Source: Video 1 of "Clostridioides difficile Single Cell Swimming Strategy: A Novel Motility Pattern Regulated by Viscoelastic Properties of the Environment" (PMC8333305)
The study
The authors film live C. difficile, a rod-shaped anaerobic gut bacterium that in most strains carries flagella all around the cell, and track single cells in media of different composition, with or without added high molecular weight polymers.

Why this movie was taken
It shows several strains in ordinary growth medium (100% BHIS, a brain heart infusion broth) with no polymer added. The caption lists 630 Δerm (clade 1), DSM 100002 (clade 1), R20291 (clade 2), DSM 102978 (clade 3), DSM 28670 (clade 4) and DSM 100005 (clade 4). The strains seem to be shown one after another, full frame; the first clip is labelled 630 Δerm. Phase contrast, 10x objective, grey-scale inverted during filming; no fluorescent marker. Cells are under a sealed cover slip at room temperature. Recorded at 30 frames per second; the clock at top right appears to be in seconds and probably restarts with each strain. Scale bar 20 µm.

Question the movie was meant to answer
Do single cells of these strains move in plain broth, and if so, how, and does this differ between strains?

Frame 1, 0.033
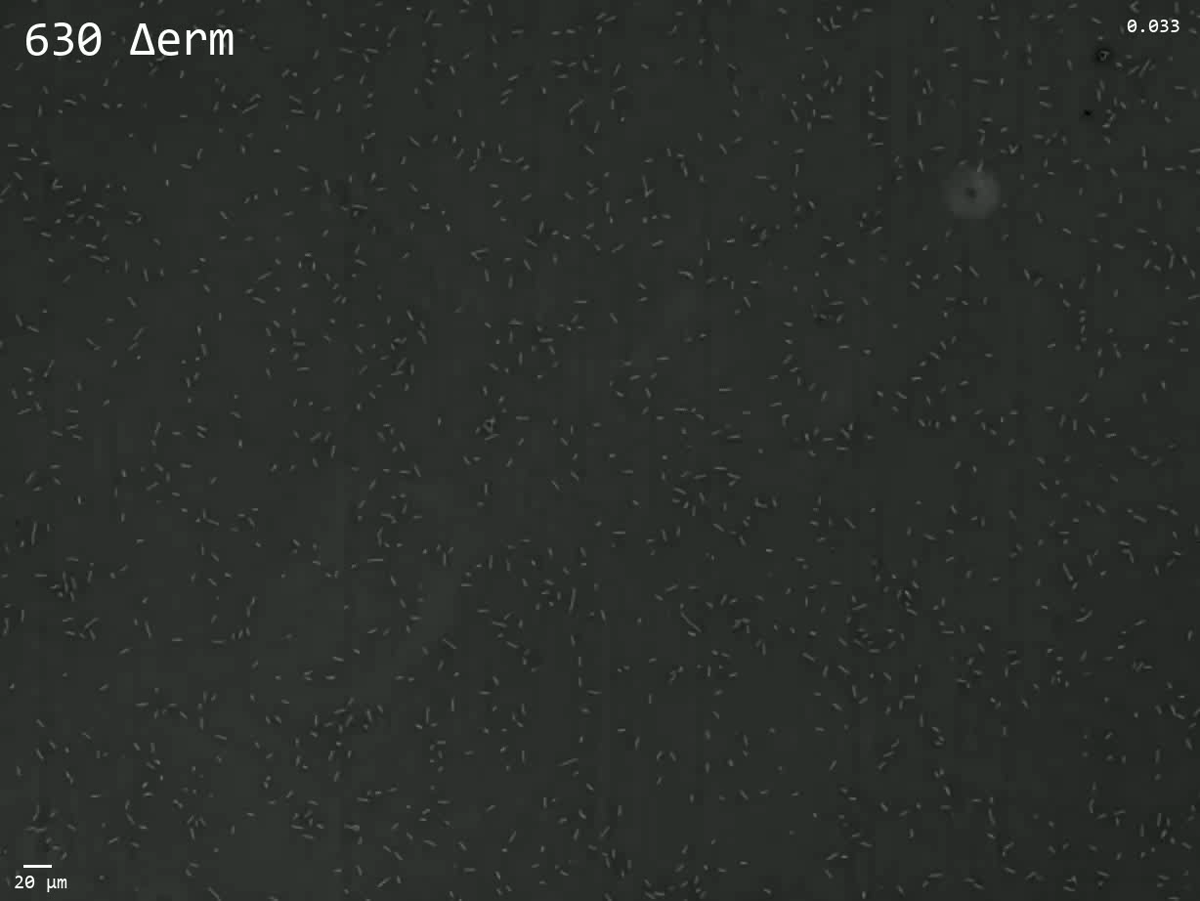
Clostridioides difficile swims, when it swims, with flagella that in most strains sprout from all around the rod. In well-studied bacteria with this layout, such as E. coli, ion flow through membrane motors spins the helical filaments, which gather into a bundle and push the cell. At this scale viscosity dominates, so a cell stops almost at once when thrust stops, and thrust depends on how well the filaments grip the surrounding fluid. The experiment asks whether thin, polymer-free broth lets these cells turn flagellar rotation into travel. The flagella cannot be seen at 10x, so their work must be inferred from cell paths. Useful swimming would give sustained displacement, Brownian motion a random jiggle, and bulk flow a shared drift. Oxygen exposure could also disable this anaerobe, so stillness alone would not prove that the flagella are absent.

At the start, 630 Δerm is a dispersed population of hundreds of separate rods, most several micrometres long. Some are about twice as long or bent in the middle, probably daughters still joined after division, which suggests a recently growing culture. The rods point in all directions, with only small local groups and no large aggregates, so most have room to move. One still frame cannot show whether any are swimming.

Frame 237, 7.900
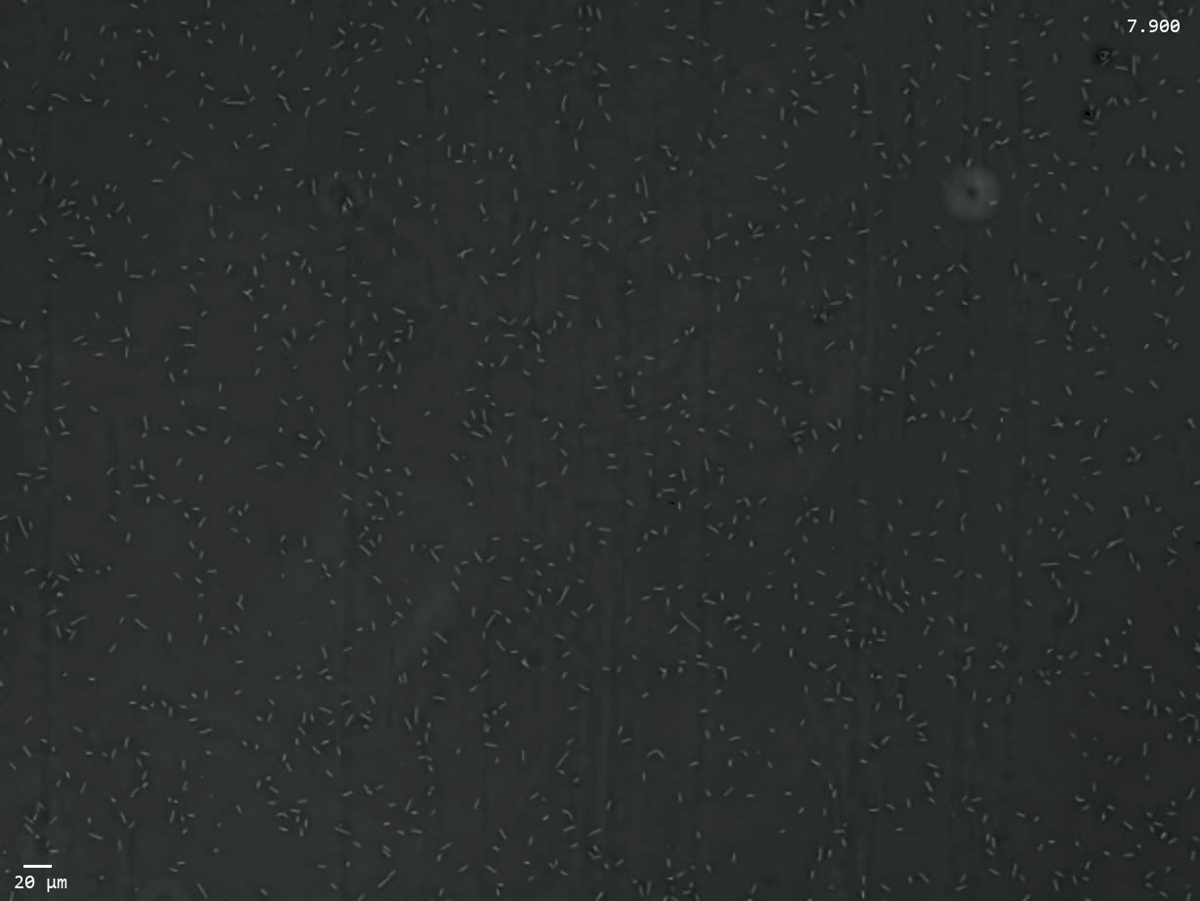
Over about eight seconds, 630 Δerm cells make no runs of their own, but nearly the whole population is carried the same way, about 5 µm at roughly 0.6 µm/s. Cells all over the field share this direction while specks of debris and a few attached rods stay put, so slow fluid flow is moving loose cells over the glass. Once that drift is allowed for, rods stray only about 2 µm, as thermal motion predicts, whereas a swimmer holding 10 µm/s would cover about 80 µm in a direction of its own.

The cells nevertheless show signs of working flagella. Most turning is irregular, yet about one in fourteen of the well-resolved rods ends up more than half a revolution round, and a few complete a full turn while keeping mostly one sense. Thermal motion should turn a 4 µm rod by only about 70 degrees in this time, so this persistence probably comes from flagellar torque. Both senses are equally common, which argues against a shared shear. Longer rods turn less, as greater drag predicts. Motors therefore probably run in at least some cells, but their rotation does not add up to travel.

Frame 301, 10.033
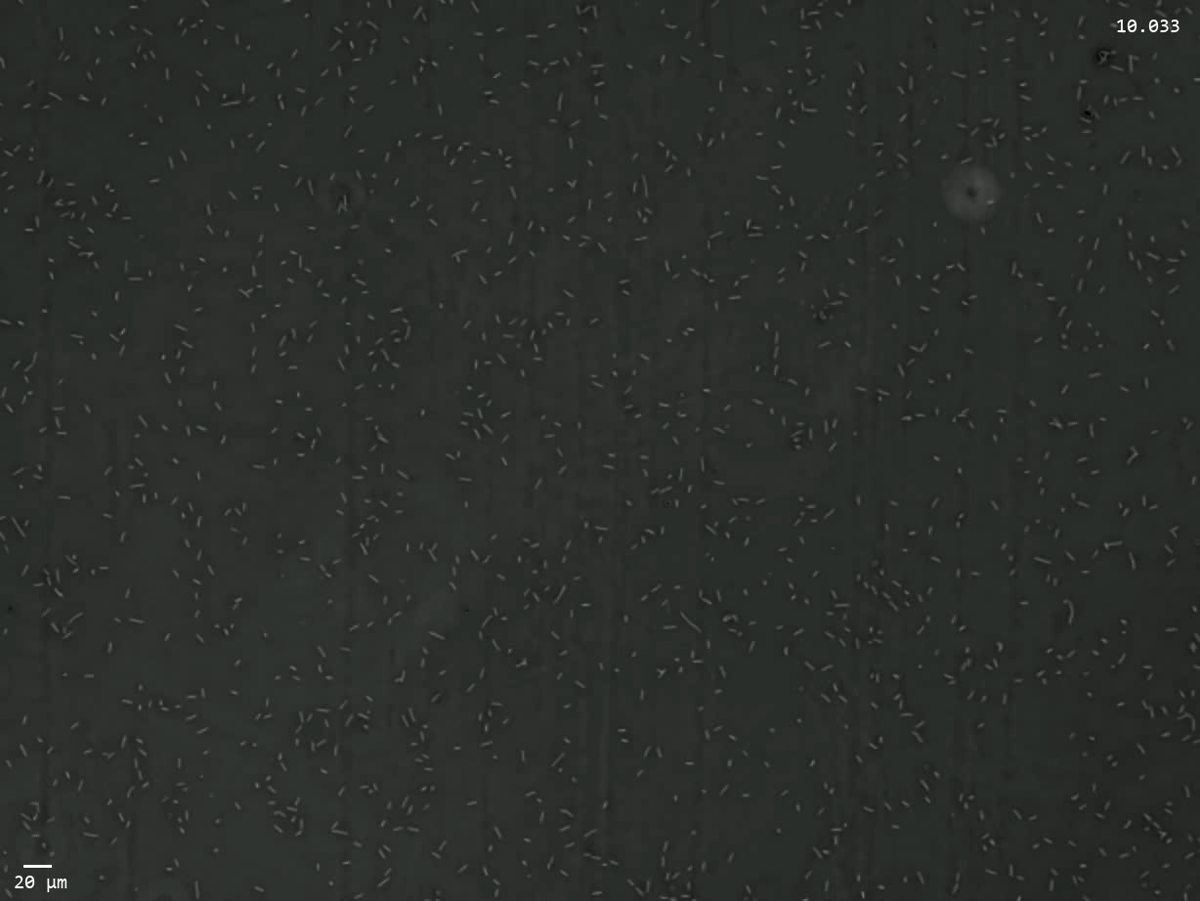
The 630 Δerm cells still do not turn flagellar work into travel of their own. Over these two seconds the slow flow carries most of them together by another 1.4 µm, and relative to their drifting neighbours they typically shift by less than a micrometre or so. No cell makes an obvious run. The flow is far too slow and too uniform to hide one, since a cell holding 10 µm/s would part from its neighbours by about 20 µm.

Closer time sampling makes large back-and-forth excursions unlikely too, although strokes of a micrometre or less, or faster than about a third of a second, could still escape notice.

Short rods commonly swing by about 20 degrees and some by well over 90, while the longer ones turn less, as their greater drag predicts. One long rod near the edge of the population turns gradually from oblique to almost flat while staying local. Two seconds is too short to separate steady torque from chance in any one rod, but the swings fit the persistent turning already seen. Motors that turn the body without useful grip on the fluid remain the likelier reading than motors that are all idle.

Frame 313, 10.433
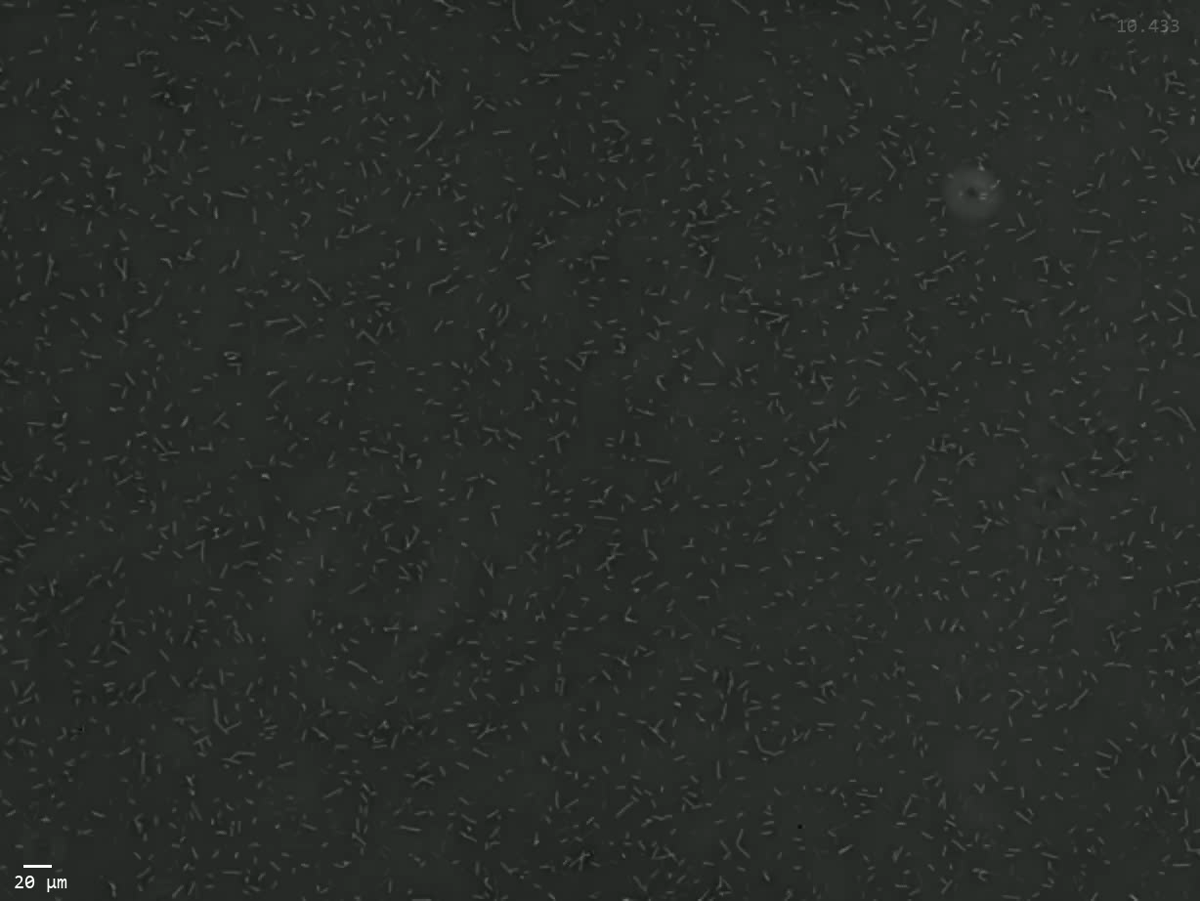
The 630 Δerm observation ends here without any of its cells having made a sustained run, and a second population takes over. The apparent burst of new cells is a dissolve between clips, not division or arrival: the old rods fade in place while different ones appear everywhere at once. By caption order this is probably DSM 100002, also clade 1, but no label confirms it yet.

The new cells are more crowded and include more long, kinked or end-to-end rods, which suggests daughters that stay joined after septation, or elongated cells that have divided less often. Density may simply reflect culture age or loading, so neither difference can be assigned to the strain. Longer bodies matter for motility because they meet more drag and turn much more slowly by thermal motion, so persistent turning in them would point more strongly to flagellar torque. Several bent and long cells hold their place as the clip appears, but this fraction of a second is too brief to judge swimming.

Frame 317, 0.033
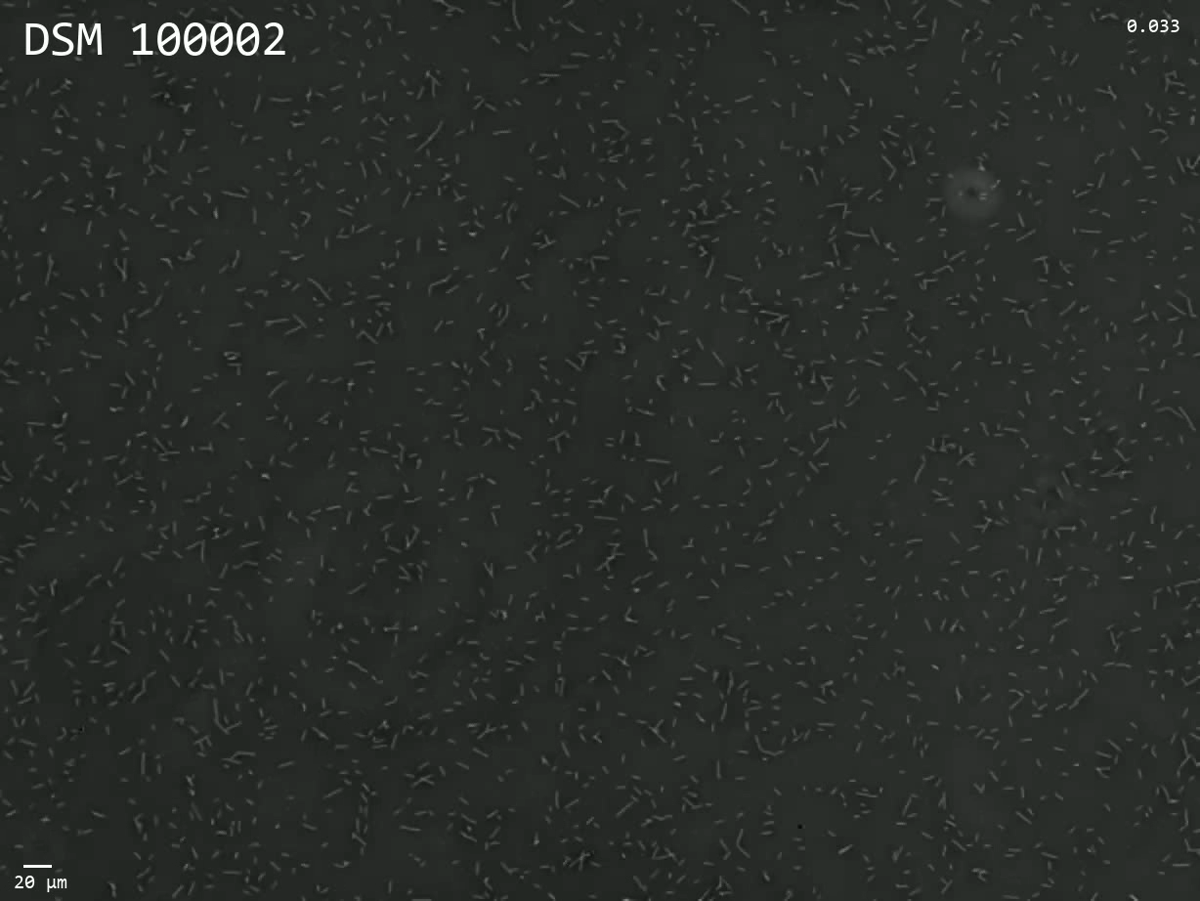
These cells are DSM 100002, as the label now confirms, so this population offers a second clade 1 strain to compare with 630 Δerm. The cells have not visibly changed: the long, bent and V-shaped rods keep the same positions and angles. The clock has only just restarted at 0.033, so the dissolve probably showed a held opening image. The apparent stillness I noted as the clip appeared is therefore no evidence about motility.

The population starts as many separate rods pointing in all directions, with some paired or chained cells, so swimmers would have room to show themselves. Shared clade does not guarantee shared behaviour. In some C. difficile strains, other work has shown that an invertible DNA switch turns flagellar gene expression on or off, so a single culture can mix flagellated and bare cells. If that applies here, a moving minority among non-swimmers would be possible, and the coming seconds should be read cell by cell.

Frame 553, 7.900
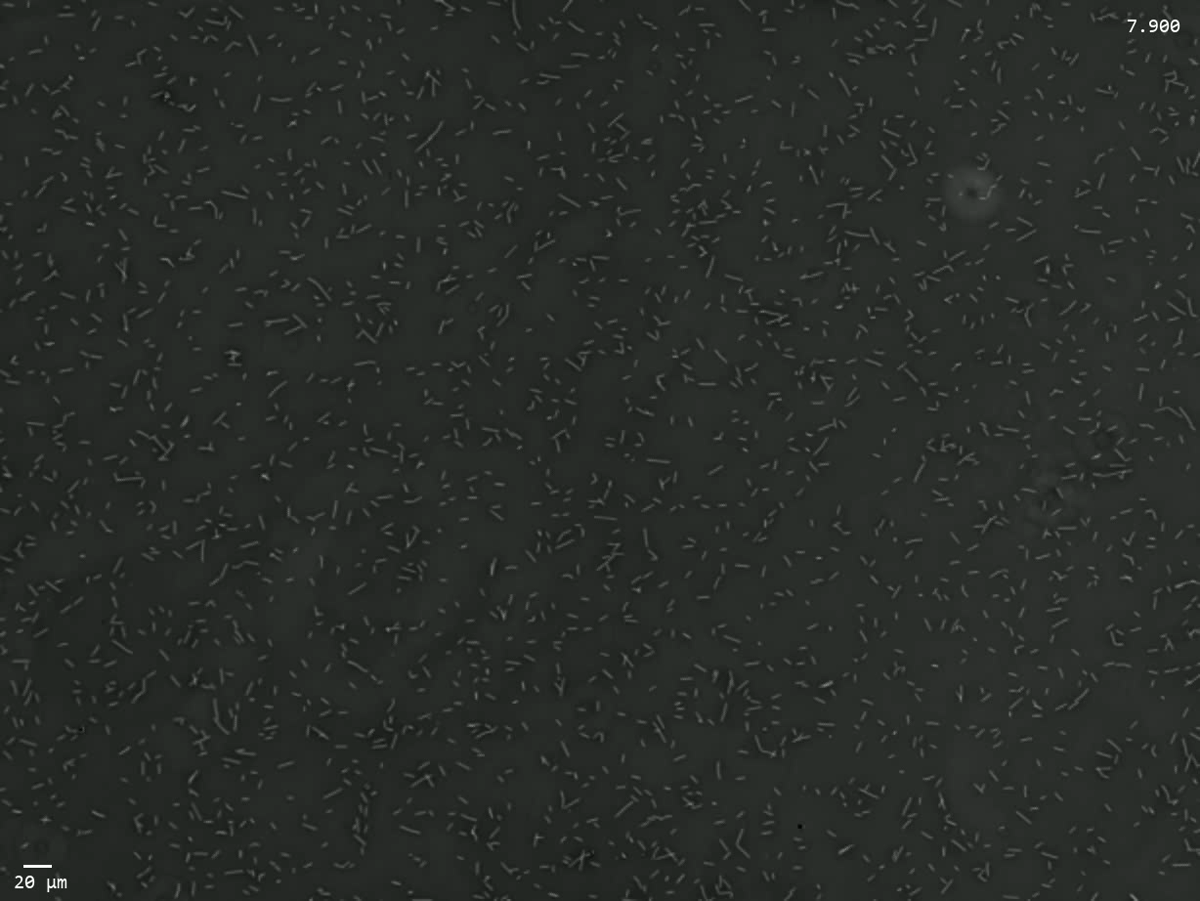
DSM 100002 differs from its clade relative 630 Δerm in one respect: about three quarters of its cells do not move at all over nearly eight seconds. Thermal motion alone would carry a free rod of this size about 2 to 3 µm, yet these stay within a few tenths of a micrometre and hold their angles, so they are probably attached to the glass. Short rods are held as well as the long, bent and V-shaped ones, so attachment, not length, explains most of the stillness.

The loose minority moves among them. Its rods shift typically by about 2 µm, as thermal motion predicts, and none makes a recognisable sustained run. Yet roughly one in eleven of the well-resolved loose rods turns through more than half a revolution, and a few through a full revolution or more in a largely constant sense, both senses being about equally common. Thermal motion should give about 60 degrees, so flagellar motors are probably working in these cells. No shared drift of any size hides travel. Attached cells cannot test swimming, so the evidence for this strain rests on the few hundred loose ones: they turn, but do not travel.

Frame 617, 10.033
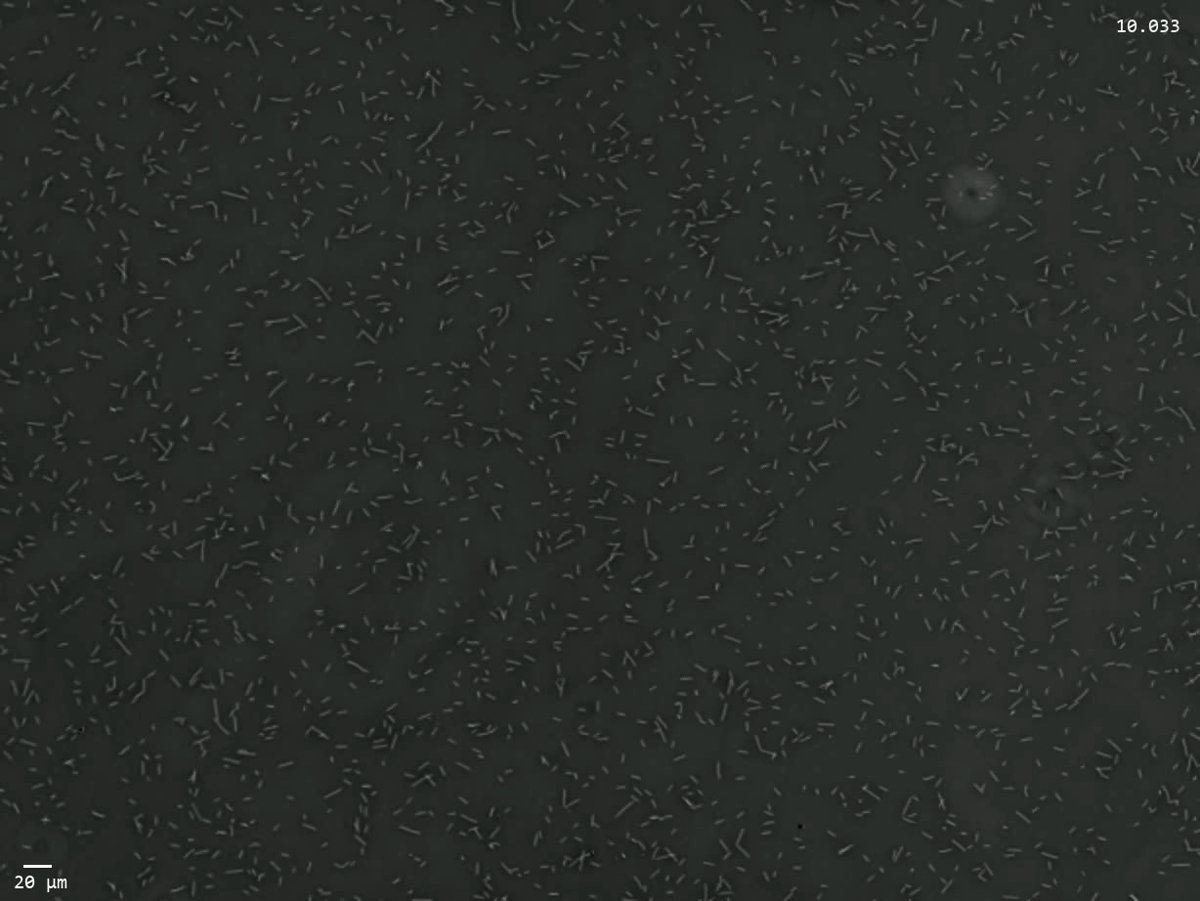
DSM 100002 still does not swim: over these two seconds about four fifths of its rods stay fixed in place and angle, and the loose ones shift by no more than about 4 µm. The fixed cells are too still for free rods. As a rough estimate, thermal motion in thin broth would carry a 3 to 4 µm rod one or two micrometres in two seconds and turn it by tens of degrees, and even a 10 µm rod by about ten degrees, so attachment to the glass is the likelier reason for their rest.

The loose rods translate about as far as thermal motion allows, but a few turn through more than half a revolution in this time, several times the thermal expectation, and so add to the evidence for torque from working flagella.

Finer sampling makes a brief dash unlikely, since a cell holding 10 µm/s would cover roughly 20 µm and no such path stands out. Short strokes that cancel out could still be missed. Both clade 1 strains now share the same behaviour among their loose cells: some rods turn persistently, but none gains useful forward thrust.

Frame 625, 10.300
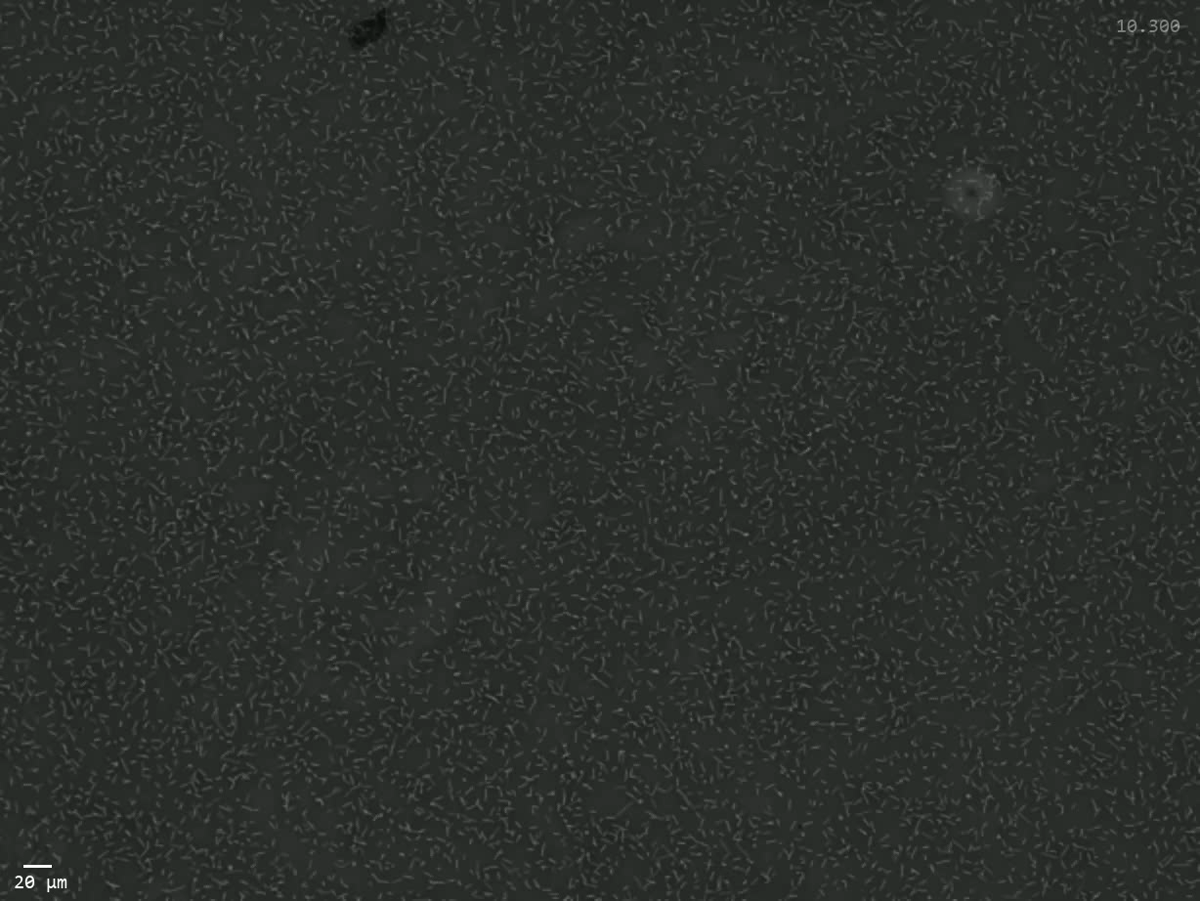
DSM 100002 leaves its observation without any recognisable sustained run, and a third population takes over through another dissolve, so the sudden crowding is not growth or arrival of cells. By caption order these are probably R20291, clade 2, though no label confirms it yet.

The new cells are far more numerous, and most look shorter and slimmer, many slightly curved, with fewer of the long, kinked chains. They may be separating promptly after division or have slowed their growth, but culture age and loading could explain both length and density. Their size changes the test: short rods diffuse and turn faster, so lively jiggling will be weaker evidence of flagellar work. Only travel over many body lengths, or turning that keeps one sense through whole revolutions, will count. Crowding also makes individual paths easier to confuse. The flagellar DNA switch I mentioned was found in both orientations in R20291 (PMC5386303), so mixed behaviour is plausible if the identity holds. This opening moment cannot yet show motility.

